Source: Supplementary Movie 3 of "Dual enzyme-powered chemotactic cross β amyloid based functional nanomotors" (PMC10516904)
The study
The authors assemble a short peptide from the core of amyloid-β (Ac-KLVFFAL) into nanotubes, shorten them by probe sonication (about 180–560 nm long), bind enzymes to their surface, and test how the tubes move in different substrates. There are no cells in this work.

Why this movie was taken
It is one of a series with different urea concentrations (0, 25, 50 and 100 mM), with controls lacking urease or using long, unsonicated tubes. Here short nanotubes carrying urease, which converts urea to ammonia and CO2, are in 50 mM urea spread through the liquid. It is a single-panel, greyscale time-lapse light microscopy view without a fluorescent label; the exact optical mode is not stated for this movie. Blue lines are tracking trajectories of five particles, drawn on by the authors. Scale bar 10 µm. 50 frames; no clock is printed and the frame interval is not given here.

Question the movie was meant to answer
How do individual urease-carrying nanotubes move in 50 mM urea, how far do they go, and do their paths have any preferred direction?

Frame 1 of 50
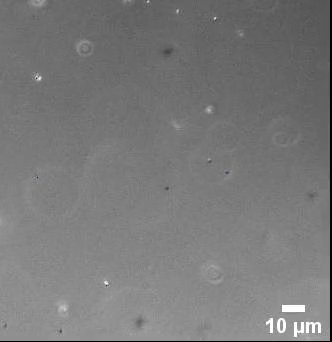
The moving parts here are short nanotubes of Ac-KLVFFAL, the sticky core of amyloid-β, with urease bound to their surface. Urease hydrolyses urea to ammonia and CO2, which in water yield largely ammonium and bicarbonate, so each tube is a small chemical source in a liquid full of fuel. If product release is uneven around a tube, local solute or ion gradients could drive flow along its surface and push it; that mechanism is a proposal this movie cannot test directly. Thermal collisions also jostle and turn such tubes, and a free rod this short should lose its heading within a fraction of a second. Because urea is spread evenly, no imposed gradient should favour one direction. The test is how far individual tubes travel, and whether they share a heading, which would suggest drift.

At this starting point the particles are scattered singly through the liquid, with no obvious large clumps. Sharp spots and broad defocused rings show that they lie at different depths, free to leave focus. Each spot is blurred wider than a tube, so length, orientation and small aggregates cannot be resolved. Tracks have barely begun, and one still frame reveals neither motion nor urease activity.

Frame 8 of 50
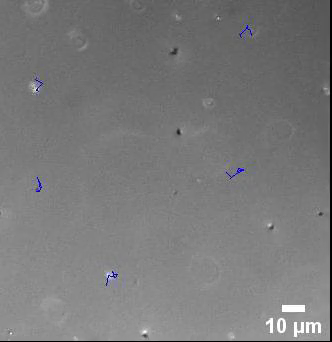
The nanotubes are wandering rather than cruising. Each of the five tracked particles has moved, with some single-frame steps of 3–5 µm separated by shorter steps, reversals and sharp bends, and most end only about 3–7 µm from where they began. Bends like these fit tubes that turn faster than the frames are taken, so any push from urea hydrolysis would be repeatedly redirected and would look like stronger diffusion.

No common heading is clear: the two particles on the left move mainly downward, the lowest climbs, and the two on the right move mainly sideways. Their slight rightward lean is too small a sample to establish drift. Untracked particles switch between bright and dark or fade in and out as they cross the focal plane, so the flat tracks miss part of the motion. Without the frame interval or the no-urease control, thermal motion alone could still explain these steps.

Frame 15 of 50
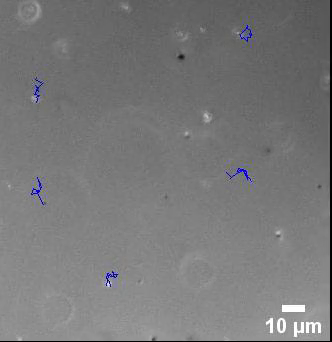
The nanotubes keep reorienting, so their travel is uneven. Two of the five loop back, the upper right one closing a ring about 5 µm across and the lowest returning to within 2 µm of its start, while the other three are now roughly 10–13 µm from theirs. Such a spread is expected of any random walk, so it does not mean that the farther travellers carry more active urease. Displacement still comes in bursts: the lower left tube covers about 6 µm within a frame or two after coiling in place.

The slight rightward lean noted earlier has faded. Instead, four tracked particles and many untracked ones shift downward over this interval, with mixed sideways motion. That may be slow drift of the liquid, superimposed on wandering; a local urea reaction would not by itself align tubes across the field. Vertical motion continues too, as one central particle alternates between dark, bright and faint. By my estimate, heat alone should make a rod this short diffuse at a few µm²/s in water, so frame timing is needed to judge enhancement.

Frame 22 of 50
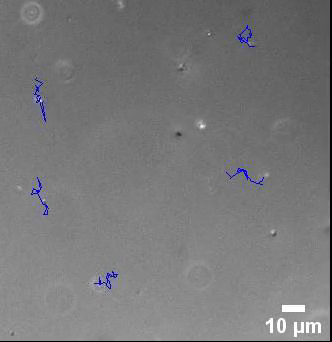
The nanotubes keep wandering, and the tracked five share no heading, as expected if they reorient faster than the frames sample them. The lowest has moved about 6 µm left, the upper right has left its ring, moving down and right, and the lower left goes down about 5 µm and comes back up. The untracked neighbours are less even-handed. Most that can be followed sink, from about 1 to 10 µm, while a faint ring at the right rises. Slow, patchy downward flow therefore remains a fair explanation alongside chance.

Two striking track steps are probably not propulsion. The upper left track shoots out about 10 µm in one frame and returns, while a bright particle stays at the original coil and none is visible at the far tip, so this is a false link. The middle right track now ends about 16 µm from its start, but its last step turns up toward a neighbour that has just sunk in from above, so the tracker may have changed particles. By contrast, the lower left tube's earlier burst looks real, since a similar dark particle sits at successive points along it. Even so, a real step of that size need not be urease-driven.

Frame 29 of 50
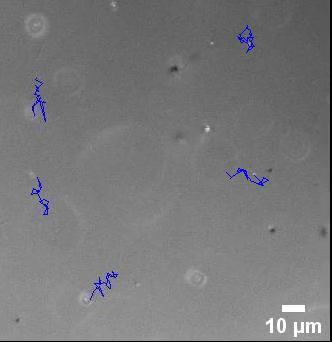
The nanotubes still lose their heading quickly, so any push from urea hydrolysis is adding to wandering rather than sustaining a run. The middle right track reaches its farthest point and then doubles back about 7 µm, but this is probably a change of particle. Around the turn the track sits on a neighbour that has flicked from bright to dark; that dark particle remains beyond the turn, while the track now ends on a small bright one. The lower left track folds back on itself and then stops growing, with no clear particle at its tip, so that tube has probably left focus. The upper left and lowest each gain about 7–8 µm, mainly downward.

Downward shifts recur among untracked particles in the upper field, but others rise near the lower left. Slow, uneven flow could explain this; so could chance in so small a sample.

One central particle flips repeatedly between dark and bright while barely moving sideways. It is probably bobbing through focus, although tumbling could contribute, and neither requires urease activity.

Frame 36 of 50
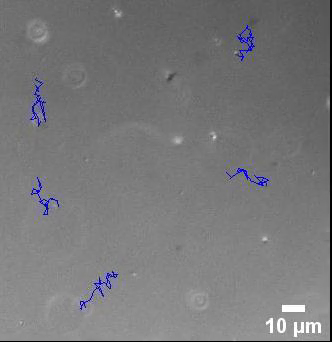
Slow drift of the liquid now looks like a stronger contributor to this motion, alongside the tubes' random wandering. Four tracked particles end lower than they began the interval, by roughly 2–5 µm, though their sideways steps differ. Several untracked neighbours across the field also descend about 2–4 µm, and a defocused one low in the field moves about 9 µm, fairly steadily. Some particles still rise, including one near the lowest track, so any flow is weak, varies with depth, or is masked by random steps. Unless it is subtracted, such flow would make displacement grow like propulsion.

The lowest tube is heading away down and left, yet its whole track spans only about 22 µm. The middle right track returns near its earlier turn, leaving little net progress, and no particle is clear at its tip, so its identity stays uncertain.

Two central particles show changing paired spots; they are perhaps clusters tumbling slowly, since single short tubes should turn faster.

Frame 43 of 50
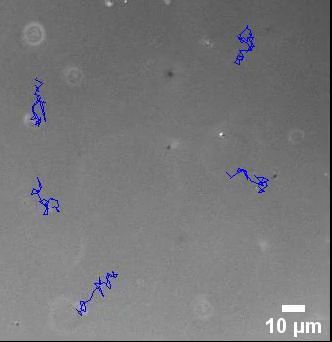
The tubes are still wandering, and most stay within or beside places they have already been, as a random walk does when urea hydrolysis offers no fixed direction. The upper left tube stays within its lower coil, the lower left curls down another 2–3 µm and then halts, and the upper right and lowest creep a few µm down and left. The lowest track still spans only about 25 µm. The middle right track drops about 4 µm, with a small bright particle near it, but a separate dark particle is approaching, so its identity remains uncertain.

Slow downward drift remains plausible but shows only weakly here: a few neighbours sink by about 1–5 µm, while others hold their height. It cannot be uniform, since a bright particle near the top rises about 4 µm while moving left, and a central one moves about 3 µm right.

I suggested tumbling clusters earlier, but one paired central particle now appears as a single dark spot, so a change in focus could explain its appearance equally well.

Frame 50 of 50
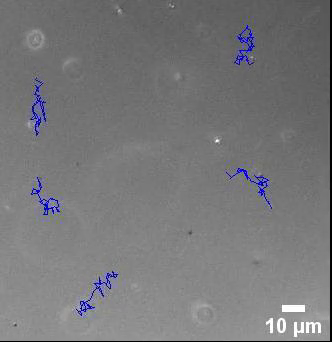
The tubes finish as they began, wandering without sustained runs, but with a possible downward drift underneath. The upper left track leaves its coil and drops about 4 µm. The upper right and lowest tubes turn back to the right by roughly 6–7 µm. The lower left track swings back about 6 µm in one frame, closing a small loop, then returns part of the way, so it ends only 2–3 µm from where the interval began. Several untracked neighbours sink 1–3 µm, though one ring at upper left rises and another at right moves left, so any flow is uneven. Urease reacting in evenly spread urea would not be expected to give separate tubes a shared heading.

The straightest late excursion, about 8 µm down and right on the middle right track, is weak evidence for propulsion. No particle is clear at the track's end, while the dark neighbour has moved several µm left into the old coil.

The five tracks finally span about 17–26 µm. That range could reflect thermal diffusion, drift and perhaps urease-enhanced motion; separating them needs frame timing, drift-corrected mean squared displacements from many tubes, and the no-urea and no-urease controls.

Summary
Short Ac-KLVFFAL nanotubes carry urease, which hydrolyses urea to ammonia and CO2, so each tube is a potential chemical source in evenly spread fuel. Uneven product release could push a tube, but rotation would keep redirecting that push. By frame 8 the five tracked particles were already wandering, with bends and reversals. At frame 15 two had looped back while three were about 10–13 µm from their starts. By frame 22 the middle right track was about 16 µm out, but there it probably jumped to a neighbour, and by frame 29 it was back on a small bright particle. By frame 36 many particles had descended, and at frame 50 the tracks spanned about 17–26 µm.

First and last positions show what single intervals show only weakly: all five tracks end about 10–25 µm lower, although their sideways displacements differ. Several untracked particles that can be followed throughout also descend, by about 8–17 µm. Slow drift therefore contributes. Times are frame numbers only; neither urease activity nor propulsion is directly visible.

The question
The movie answers this partly. Individual particles move irregularly, bending and looping (frames 8–29), without sustained runs. Their starting and end points lie roughly 11–25 µm apart over 50 frames, though the middle right value depends on doubtful links and the upper left track includes one false excursion (frame 20). Sideways there is no shared direction; downward there is (compare frames 1 and 50). Liquid or stage drift explains a shared heading better than tubes propelling themselves independently.

Two clear untracked particles near the centre move about 1.3–1.5 µm per frame (root mean square) and drift down about 0.25 µm per frame. With drift subtracted, their squared displacement grows roughly in proportion to time, as in diffusion, so no persistent swimming shows at this sampling. In the authors' other movies, also of 50 frames, the one track without urea spans about 6 µm and the four without urease about 2 µm. That would fit urease-enhanced motion, but those movies follow few particles, particle size may differ, some of the no-urease particles barely move at all, and no frame intervals are known. Enhancement is therefore suggested, not established.

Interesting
1. The descent is shared but uneven: a ring at the top left sinks fairly steadily, a bright particle near the centre sinks mainly after frame 8, and a defocused ring low in the field sinks mostly after frame 29. A ring at the right and a bright particle near the top barely change height. This could be depth-dependent flow, perhaps convection or evaporation, blurred by random motion. I am fairly confident of drift, but not its cause. Track stuck beads and inert tracers at several depths, and repeat without urea.

2. Particles switch between dark, bright and ring-like forms, so they probably move through depth, and flat tracks underestimate travel. I am fairly confident, although tumbling may contribute. Three-dimensional holographic tracking, already used to follow larger urease micromotors (PMC7404610), would separate the two.

3. Some particles look paired or unusually large, perhaps small clusters. Clustering would alter drag, rotation and urease load; ammonia from the reaction also raises pH, which could alter peptide charge and sticking. I am unsure, since defocus looks similar. Measure size by light scattering and electron microscopy over time, with and without urea, and in stronger buffer.

